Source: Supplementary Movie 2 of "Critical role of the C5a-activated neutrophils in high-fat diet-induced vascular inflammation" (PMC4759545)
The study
The authors feed mice a high-fat diet or normal chow for 1, 2, 4 or 8 weeks, and use intravital microscopy to look for white blood cells (leukocytes) rolling on or adhering to the inner surface of the femoral artery in the living, anaesthetised animal.

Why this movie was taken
It is the normal-chow control for the 1-week time point, paired with a movie of a mouse on high-fat diet. The animal is a male wild-type C57BL/6 mouse, put on its diet at 7 weeks of age. Rhodamine 6G was injected into the right femoral vein as the fluorescent dye to show leukocytes; the left femoral artery was viewed at the level of the epigastric branch with a 20× water-immersion objective. Single greyscale panel, no labels, clock or scale bar. The methods state 1 min recordings at 5 frames per second; this file has 60 frames, so its true frame interval is uncertain.

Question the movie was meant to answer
Do leukocytes interact with the artery wall in a mouse on normal chow for 1 week, and if so, how many and in what way (rolling or adhering)?

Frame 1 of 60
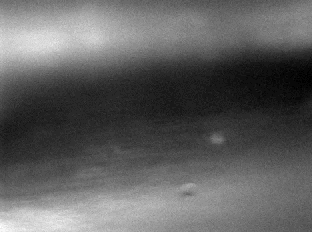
The femoral artery carries fast, pulsatile blood past an endothelium that, at rest, gives leukocytes little to hold on to. In inflamed vessels, endothelial cells display P- and E-selectin, which let leukocytes tether and roll; chemokines then activate leukocyte integrins, which bind ICAM-1 and VCAM-1 and arrest the cell. High arterial shear works against those first bonds, so leukocyte contact is normally much rarer here than in venules. This mouse has eaten only chow for a week, so the movie probes that baseline.

Rhodamine 6G accumulates in mitochondria, so it marks leukocytes, but also platelets and vessel-wall cells. Red cells lack mitochondria and absorb light, which probably explains why the blood-filled lumen forms the dark band running lengthwise between brighter wall and surrounding tissue.

The artery looks nearly free of leukocytes now: one compact, labelled body, probably a leukocyte, lies toward one side of the lumen, over the dim zone where the wall begins. Its roundness suggests a cell slow enough not to smear during the exposure, but a single frame cannot separate rolling from adhesion. A second small body, half bright and half shadowed, sits over the brighter wall nearby; it could be a cell or a feature of the tissue outside the vessel. Whether either one moves will decide.

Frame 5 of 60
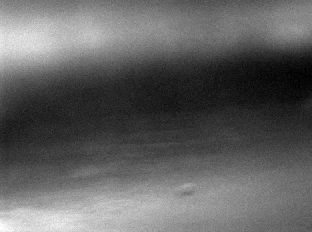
The artery wall does not keep hold of the leukocyte-like body seen at the start: it is gone by the next recorded frame and does not return, so it was not firmly adherent. Its round outline fits a momentary slow contact, perhaps a selectin tether that broke under shear, but a cell passing through the focal plane could look the same, so I would not call it rolling.

A smaller labelled speck then appears over the same side of the lumen, further along, shifts slightly over one frame, and fades. It could be a brief leukocyte contact or a platelet, which also takes up rhodamine 6G. Its smaller size and offset across the vessel make it hard to link to the first cell.

The half-shadowed body stays put while its shading changes a little, probably as the artery pulses. That persistence fits either a firmly attached cell or a fixed feature in the wall or surrounding tissue; its relief-like shadow and position over the bright margin favour the latter.

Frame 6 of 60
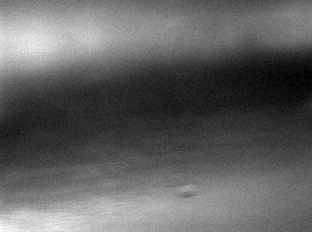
The endothelium captures no leukocyte over this interval: no compact labelled cell rests on the wall or advances along it. Faint lengthwise streaks over the dim side of the lumen in the previous frame are gone or changed in this one. They could be labelled cells smeared by fast flow, but they could equally be wall texture passing through focus, so I would not count them as contacts.

The main change is mechanical. Both margins of the blood-filled lumen shift slightly the same way, which suggests the whole artery is being displaced, probably by the pulse or breathing, more than it is dilating. A small focus change could contribute.

The half-shadowed body moves only slightly, in that same direction, and otherwise keeps its place in the wall region. That argues against rolling, since a rolling cell would travel along the vessel, but a fixed tissue feature and a firmly adherent cell remain possible.

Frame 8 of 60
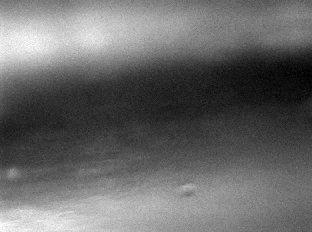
A probable leukocyte has come close to the artery wall: a compact, rounded, labelled body now lies over the dim side of the lumen, at the end of the visible segment, where no distinct cell was resolved in the two preceding frames. A leukocyte carried freely in fast arterial flow would probably smear, so its compactness suggests it was slowed near the endothelium, perhaps by a short-lived selectin bond. One sighting cannot separate that from a slow near-wall passage. If it is rolling, it should reappear further along the wall; if adherent, it should stay put.

The faint lengthwise streaks nearby lie in almost the same place in consecutive frames, which favours wall structure, perhaps flow-aligned endothelium or connective-tissue fibres moving in and out of focus, over the smeared cells I considered earlier. The half-shadowed body still holds its place along the vessel, so it is not rolling, though its identity remains open.

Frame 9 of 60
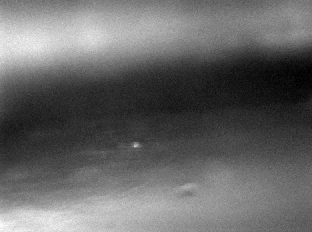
The artery wall again fails to hold its visitor. The rounded body at the end of the segment is gone one frame later, so it was not firmly adherent. A smaller, sharper labelled body now lies well along the vessel and closer to the middle of the lumen. If it is the same cell, it crossed much of the visible segment in one frame, faster than the steady, slow travel expected of selectin-mediated rolling. Its smaller size and sideways offset make a second cell, or a platelet or small platelet clump, at least as likely.

The new body has a faint lengthwise tail on the side where the earlier visitor lay, which suggests it moved during the exposure and paused briefly near the endothelium; the tail could mark where it came from or where it was going. A broad, diffuse glow also appears beyond the half-shadowed body, on the lumen's side of it, with no counterpart one frame ago. It is probably another labelled cell passing out of focus. Other faint streaks now lie nearer the lumen's centre than those in the last frame, although the artery has barely shifted, so some streaks are probably cells smeared by flow.

The half-shadowed body stays in place with softer shading, consistent with a small focus change and still not rolling.

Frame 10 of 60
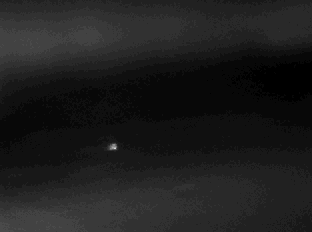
A strongly labelled body, probably a leukocyte, is now close to the artery wall, along nearly the same lengthwise path as the previous one but three to four body widths away. One cell could have made this short step by slow rolling on selectin bonds or by drifting slowly past the wall. The new body lies on the side of the earlier one where its tail pointed, which fits one cell if the tail marked where it was heading: a cell that paused and then moved off within one exposure would leave such a mark. The exposure does not record which came first, and the new body is several times brighter, so a second cell, or a change of focus on the same one, remains possible. It looks slightly lobed, which fits a leukocyte better than a single platelet, although a small platelet clump is possible. It was not firmly adherent here one frame ago.

The tissue has probably not lost dye: the uniform dimming is best explained by display rescaling to this very bright cell. The lost streaks therefore tell us nothing about flow. The half-shadowed body remains faintly in place, still not rolling.

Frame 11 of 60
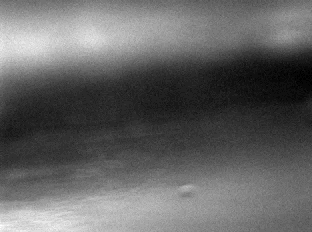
The endothelium has released, or never truly held, the strongly labelled cell: one frame later it is gone and no compact body lies further along the wall. It was therefore not firmly adherent. Selectin-mediated rolling usually slows a leukocyte enough to keep it in view over successive frames, so its disappearance favours a near-wall passage or a very brief tether. With the frame interval uncertain, I cannot tell those apart, and the cell may simply have left the focal plane.

The surrounding tissue returns to its earlier brightness, which supports display rescaling over dye loss. Lengthwise streaks are again visible over the wall side of the lumen, and could be flow-smeared cells or wall texture.

The half-shadowed body remains in place. In the previous frame it barely rose above the tissue while the passing cell was far brighter, which makes an adherent leukocyte less likely and a fixed tissue feature more likely.

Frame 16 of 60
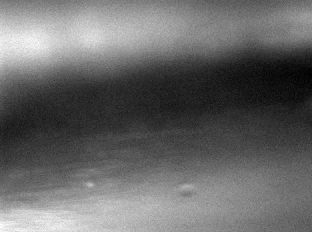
The artery wall now seems to slow a labelled cell enough to follow, the first good candidate for rolling in this movie. A diffuse glow appears beside the half-shadowed body, then shifts along the wall away from it over three successive steps, each roughly one glow-width or less and the last the shortest. Freely flowing arterial cells should cross far more of the segment between frames, so repeated short steps fit a leukocyte held by selectin bonds that form at its front and break at its rear. Even at rest, endothelium can probably support an occasional contact.

The glow sharpens to a small compact spot and drifts slightly toward the lumen, so the cell probably moved into focus along the curved wall. Its small final size leaves a platelet, or a second cell in the last frame, possible; a cell in a small vessel overlying the artery is another alternative. It is not adherent, because it keeps moving.

The half-shadowed body stays put, and the faint streaks still change without forming a trackable cell.

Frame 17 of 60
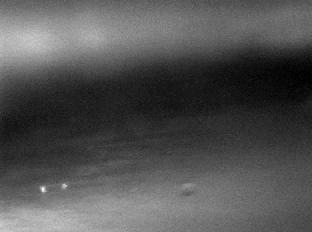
The artery wall is probably passing one labelled cell along in steps. Two labelled bodies now lie close to it, lined up along the same lengthwise path as the rolling candidate and farther from the half-shadowed body, with a faint line joining them. The nearer one lies about three of its own widths beyond the earlier spot, and the farther, brighter one has no counterpart one frame ago. A single cell that paused, moved ahead and paused again during one exposure would explain the pair, the line and the sudden arrival of the farther body. A second cell carried in by the flow or coming into focus remains possible.

Stop-and-go movement fits selectin-mediated rolling, in which bonds break and re-form. The pulse could also do it, by hurrying a cell near the wall forward and then letting it slow. The step is longer than the previous one, so I am less sure that one cell has been followed throughout. Small size leaves platelets open, and nothing here is shown to be adherent.

The tissue's uniform dimming again fits display rescaling to these bright bodies, while the half-shadowed body essentially keeps its place.

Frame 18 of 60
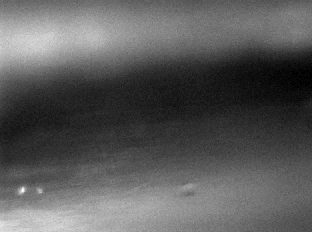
One labelled cell is probably still stepping along the artery wall. Two bodies are again in view, one behind the other and faintly joined. The dimmer, trailing one lies almost where the brighter one was a frame ago, and the brighter one is at a new place ahead. A cell that paused there across both exposures and then moved on to pause again would look like this. Its successive stops are about three to five body widths apart, with the last interval slightly shorter. Short, repeated stops near the wall fit selectin bonds braking the cell against the flow, which makes this the strongest rolling candidate so far, although pulsatile flow carrying a cell slowly past the wall could also produce them.

Two cells advancing together remain possible, perhaps with the first helping capture the second, as leukocytes do elsewhere through L-selectin and PSGL-1. However, each would have to move by nearly the distance that separates them. An image left over from the previous frame is unlikely: the very bright cell seen several frames earlier left no trace in the next frame, and the trailing body here has shifted slightly. Platelet clumps are not excluded. The half-shadowed body stays put, so tissue drift does not explain the movement.

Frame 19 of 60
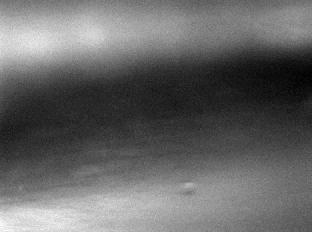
The artery wall does not hold the rolling candidate. The bright leading body is gone, and only a faint speck remains almost where it had been, about a tenth as bright. If a cell pauses across exposures, as the last two frames suggest, the speck is probably the end of its last pause, recorded just before it moved on, lifted off the endothelium or left focus. The next step of similar length would have carried it to the edge of the visible segment or beyond, which explains why no body lies ahead.

Continued rolling by two cells would also fit, but it would need the trailing cell to reach the leader's old position and dim sharply at the same moment. One brief roller, or one slow near-wall passage, is therefore the safer count, and a platelet clump remains possible. Neither reading supports firm adhesion, because every stop lasted no longer than about two frames.

The half-shadowed body stays put, as a fixed feature would.

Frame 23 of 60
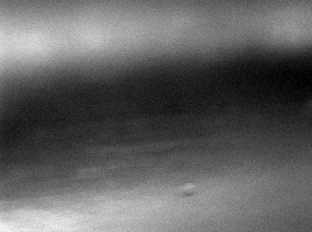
The artery wall briefly slows two labelled cells, probably leukocytes, on separate lanes, but keeps neither. After a frame with no distinct cell, a strong round body appears beside the half-shadowed body with a glow behind it, while a fainter speck lies nearer the lumen. A frame later the strong body is almost unmoved, and a dimmer patch has appeared about two body widths ahead. The speck likewise keeps its place and gains a partner ahead by a similar distance. Both pairs point the way the earlier candidates travelled.

The simplest reading is two cells, each pausing across both exposures and then moving on within the second one, so that each is recorded at two successive stops. The matching step on two lanes suggests a shared drive, probably the pulse pushing both forward together, with slow flow or brief selectin bonds holding them between pushes. Brief rolling and slow near-wall passage therefore both remain open, and the fainter one could be a platelet.

Both are gone now, so neither adhered firmly. Faint streaks return at nearly their earlier positions, favouring wall structure for those.

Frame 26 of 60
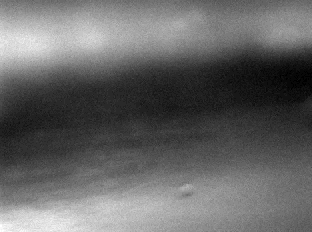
The endothelium returns to its quiet baseline: over these three steps no compact labelled cell rests on it or moves along it. The two cells seen just before have therefore left no arrested cell behind in this segment. That fits resting arterial endothelium, where too few selectin bonds probably form to brake passing leukocytes, and without that braking chemokines and integrins have little chance to arrest them. A few empty frames cannot give a contact rate, and cells in fast flow or out of focus could be missed.

The streaks now seem to have two sources. A faint patch on the wall side keeps its place throughout, as wall texture would, whereas the finer lines nearer the lumen change from frame to frame and could be flow-smeared cells. My last note's wall-structure reading should cover only the persistent ones.

The half-shadowed body blurs lengthwise, then sharpens again in nearly the same place, probably as pulse or breathing tugs the tissue; it still does not roll.

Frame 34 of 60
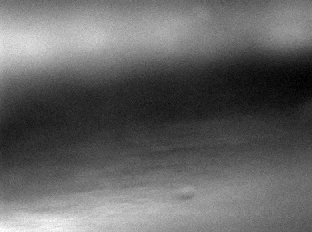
The artery wall stays free of captured leukocytes: no compact labelled cell settles on it or travels along it in the frames I can follow, extending the quiet spell seen before. Contacts therefore seem to come in scattered, brief episodes, as expected if the resting endothelium offers few selectin bonds and arterial shear breaks them quickly. A fast cell could still pass between exposures.

What does move is the artery itself. The half-shadowed body shifts slightly sideways away from the lumen, partly returns and shifts again, blurring lengthwise at times, and by the end the lumen's margins have moved the same way. Pulse or breathing probably rocks the vessel and its surroundings together, which keeps favouring a fixed tissue feature over a rolling cell.

The wall-side patch I called persistent softens and loses its shape, and fine dark and light lengthwise lines appear elsewhere. Focus shifts across aligned wall structure could explain both, but so could flowing blood, so the patch is weaker evidence for wall texture than I suggested.

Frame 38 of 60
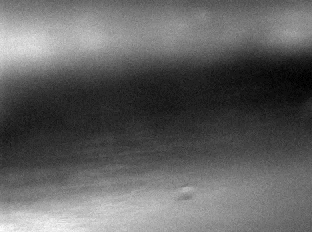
The endothelium still captures no leukocyte: no compact labelled cell comes to rest on it or advances along it through these steps. The quiet spell lengthens, which fits a resting arterial wall with too few selectin bonds to brake cells often, though a fast or out-of-focus cell would escape notice.

The artery keeps rocking sideways rather than distending. The wall next to the half-shadowed body moves back and forth by a small fraction of that body's width, and the body moves with it in step, so the two are probably held in the same tissue. The opposite margin drifts slightly away from the body and partly returns. Pulse or breathing would do this, and the changing crispness of the body's relief suggests that focus shifts a little too.

Fine lengthwise streaks gather near the wall-side margin and hold roughly the same zone over the last frames, although their details change. Aligned wall structure explains the persistence, flow-smeared cells the variation; neither counts as a contact.

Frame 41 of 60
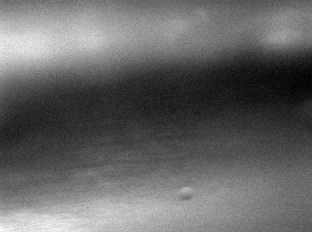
The endothelium still catches no leukocyte: over these steps no compact labelled cell stops on the wall or travels along it. The quiet spell therefore continues, as expected if resting arterial endothelium offers too few selectin bonds to brake cells often, though fast or out-of-focus cells could be missed.

Both margins of the lumen move slightly toward the half-shadowed body's side, while that body and the wall beside it shift very little. Simple distension would push the margins apart, so a sideways pulse or breathing displacement, with perhaps a new depth of the curved artery in focus, is more likely. The body has followed the neighbouring wall in the earlier rocking, so its small movement here does not show that it lies in separate tissue; the vessel is probably not displaced equally along its length.

A faint, elongated patch on the wall side keeps almost the same place over the last three frames, which restores some support for wall texture there. It is too diffuse to call an adherent cell, although an out-of-focus one cannot be excluded.

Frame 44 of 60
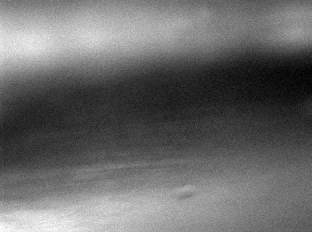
The artery wall's quiet spell is interrupted by one brief visitor, which it does not hold. A small, bright labelled body appears over the wall side in a single frame, with faint lengthwise tails, and is gone by the next. It was not firmly adherent, and one sighting cannot show rolling. A cell or platelet pausing on a short-lived bond between faster stretches would leave a compact core with tails, but so could a near-wall passage through focus. A fainter, diffuse glow lies nearer the lumen in that same frame, beyond the half-shadowed body and on the side from which the earlier candidates travelled. It is perhaps a second cell, out of focus and following behind.

Long, fine streaks appear before and after this visitor in slightly different positions. They probably include labelled cells smeared by flow, although moving wall fibres remain possible, so I would not count them as contacts.

The half-shadowed body stretches lengthwise but keeps its place, as pulse or breathing motion during the exposure would produce, and it still does not roll.

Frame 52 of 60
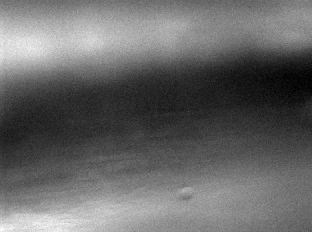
The endothelium returns to quiet after its brief visitor: no compact labelled cell stops on the wall or takes short steps along it in these frames. That visitor therefore left no arrested cell in view, as expected where few selectin bonds form and arterial shear breaks them quickly.

Blood probably keeps moving fast close to the wall. Fine lengthwise streaks change position in nearly every frame, first near the wall-side margin, later over several lanes closer to the lumen's centre, with one thin line deep in the lumen at the end. That changing pattern favours labelled cells or platelets smeared by flow, although a shifting focus across aligned wall fibres could add to it. None counts as rolling.

The half-shadowed body alternates between stretched and round without travelling, so pulse or breathing probably moves the tissue during some exposures. The lumen's margin on the opposite side shifts slightly toward this body by the end, which again suggests vessel displacement or a focus change.

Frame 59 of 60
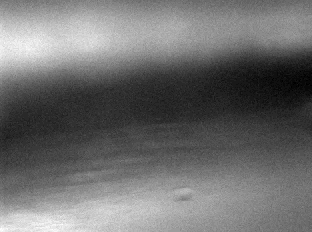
The artery wall holds no arrested cell through these frames: no compact labelled cell stops on it or advances along it in short steps. One lengthwise streak over the wall side brightens in the second-to-last step and is replaced in the last by fainter streaks on several lanes. A labelled cell smeared by fast flow near the wall would do this, though wall fibres briefly in focus could add to it, so I count no contact.

The half-shadowed body stretches and rounds up again without travelling. Since the start it has only drifted sideways by less than its own width, together with the artery wall, so it is probably a fixed tissue feature, but a firmly adherent leukocyte is not strictly excluded.

So far, the movie shows a few short-lived near-wall visitors, at most a few rolling briefly, and no convincing firm adhesion. That fits chow-fed endothelium displaying few selectins and little ICAM-1 or VCAM-1, although none of these molecules is visible here. In unstimulated mouse carotid arteries, too, leukocyte contact was virtually absent (PMC4293794). Because the frame interval is uncertain and rhodamine 6G also labels platelets, an exact rolling count is not safe.

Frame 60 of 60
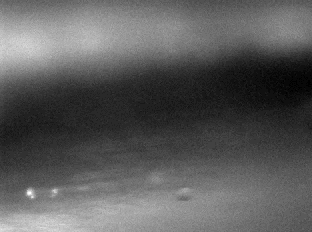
The artery wall receives one more visitor as the movie ends. A strongly labelled, slightly lobed body, probably a leukocyte or small platelet clump, now lies near the wall, with a dimmer lobed body about three body widths behind it, on the side of the half-shadowed body. A still fainter patch lies about as far behind again, and a thin line runs through all three. None was there one frame ago.

The nearly equal spacing resembles the stops of the earlier candidates and points the same way along the vessel. One cell that advanced in steps and was recorded at successive stops in one exposure is the simplest reading, although several cells following each other remain possible. Such stops fit brief braking by selectin bonds, or slow near-wall passage driven by the pulse. With no later frame, rolling and arrest cannot be tested, so it does not change the overall picture of rare, short contacts and no proven adhesion.

A diffuse glow near the half-shadowed body, toward the lumen, could be another cell out of focus. The tissue's dimming again fits display rescaling.

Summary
Resting arterial endothelium is thought to display few selectins, so leukocytes seldom tether, and shear quickly breaks the bonds that form. Without that braking, chemokines have little chance to activate integrins for arrest. The movie fits this but shows none of these molecules.

Compact rhodamine 6G-labelled bodies, probably leukocytes although platelets are possible, appeared near one side of the wall at frames 1–3 and 8–10. None stayed put. Over frames 13–19, one or two bodies advanced in short steps, the best rolling candidate. Two more passed on separate lanes at frames 21–22. A quiet spell lasted to frame 42, a single-frame visitor came at frame 43, and another cell appeared in frame 60. Diffuse glows at frames 9, 43 and 60 were probably cells out of focus. Wherever a body could be followed, it moved the same way along the vessel. Lengthwise streaks have a fixed part, probably wall structure, and a part that changes every frame, probably cells smeared by flow. Pulse or breathing rocked the artery, and one half-shadowed body moved with its wall.

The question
The movie answers this partly. Leukocytes probably do come close to the artery wall on chow, but rarely and briefly. I count about eight to ten compact passages, which may include platelets or the same cell twice. Brief rolling is plausible for one or two cells at frames 13–19 and possible at frames 9–10 and 21–22; slow near-wall passage could explain all of them. No adhesion is convincing: no passing body stopped for more than about two frames, and frame 60 cannot be tested. By contrast, one labelled body in the 4-week high-fat-diet movie keeps its place for the whole recording. The paired 1-week high-fat-diet movie, whose legend reports no interaction, contains similar short, stepping passages, so the authors probably would not count those here either. In unstimulated mouse carotid arteries leukocyte contact was virtually absent, and contacts under 2 s were not scored for the injected macrophages in that study (PMC4293794). The uncertain frame interval prevents a speed or rate, and single mice do not give a statistical comparison.

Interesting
First, labelled bodies appeared mainly on one side of the lumen. Endothelium near the branch could experience disturbed flow and display more adhesion molecules, but the focal plane may simply favour that side. Confidence is low; focusing through the vessel while mapping flow and staining VCAM-1 would test it.

Second, bodies recurred as pairs, often faintly joined, with similar spacing (frames 17–18, 21–22 and 60). At frames 17–18 and 21–22 one member lies close to a position occupied in the neighbouring frame. One cell that pauses, moves and pauses again within an exposure explains this best. An image left over from the previous frame does not: the brightest cell, at frame 10, left no trace in frame 11. The pulse may drive the steps, since two cells on separate lanes advanced by about the same distance. Cells capturing one another through L-selectin and PSGL-1 are less likely. Confidence is moderate; high-speed recording with an ECG would show whether steps follow heartbeats, and selectin blockade would show whether bonds cause the pauses.

Third, the half-shadowed body persisted throughout and followed the neighbouring wall closely, drifting less than its own width. Small bodies with the same bright-and-dark relief are present in the 4-week chow movie. I think it is probably a fixed feature of the wall or tissue, though an adherent or perivascular cell remains possible. Confidence is moderate; optical sectioning with CD45 and endothelial labels would show its identity and whether it lies inside the lumen.

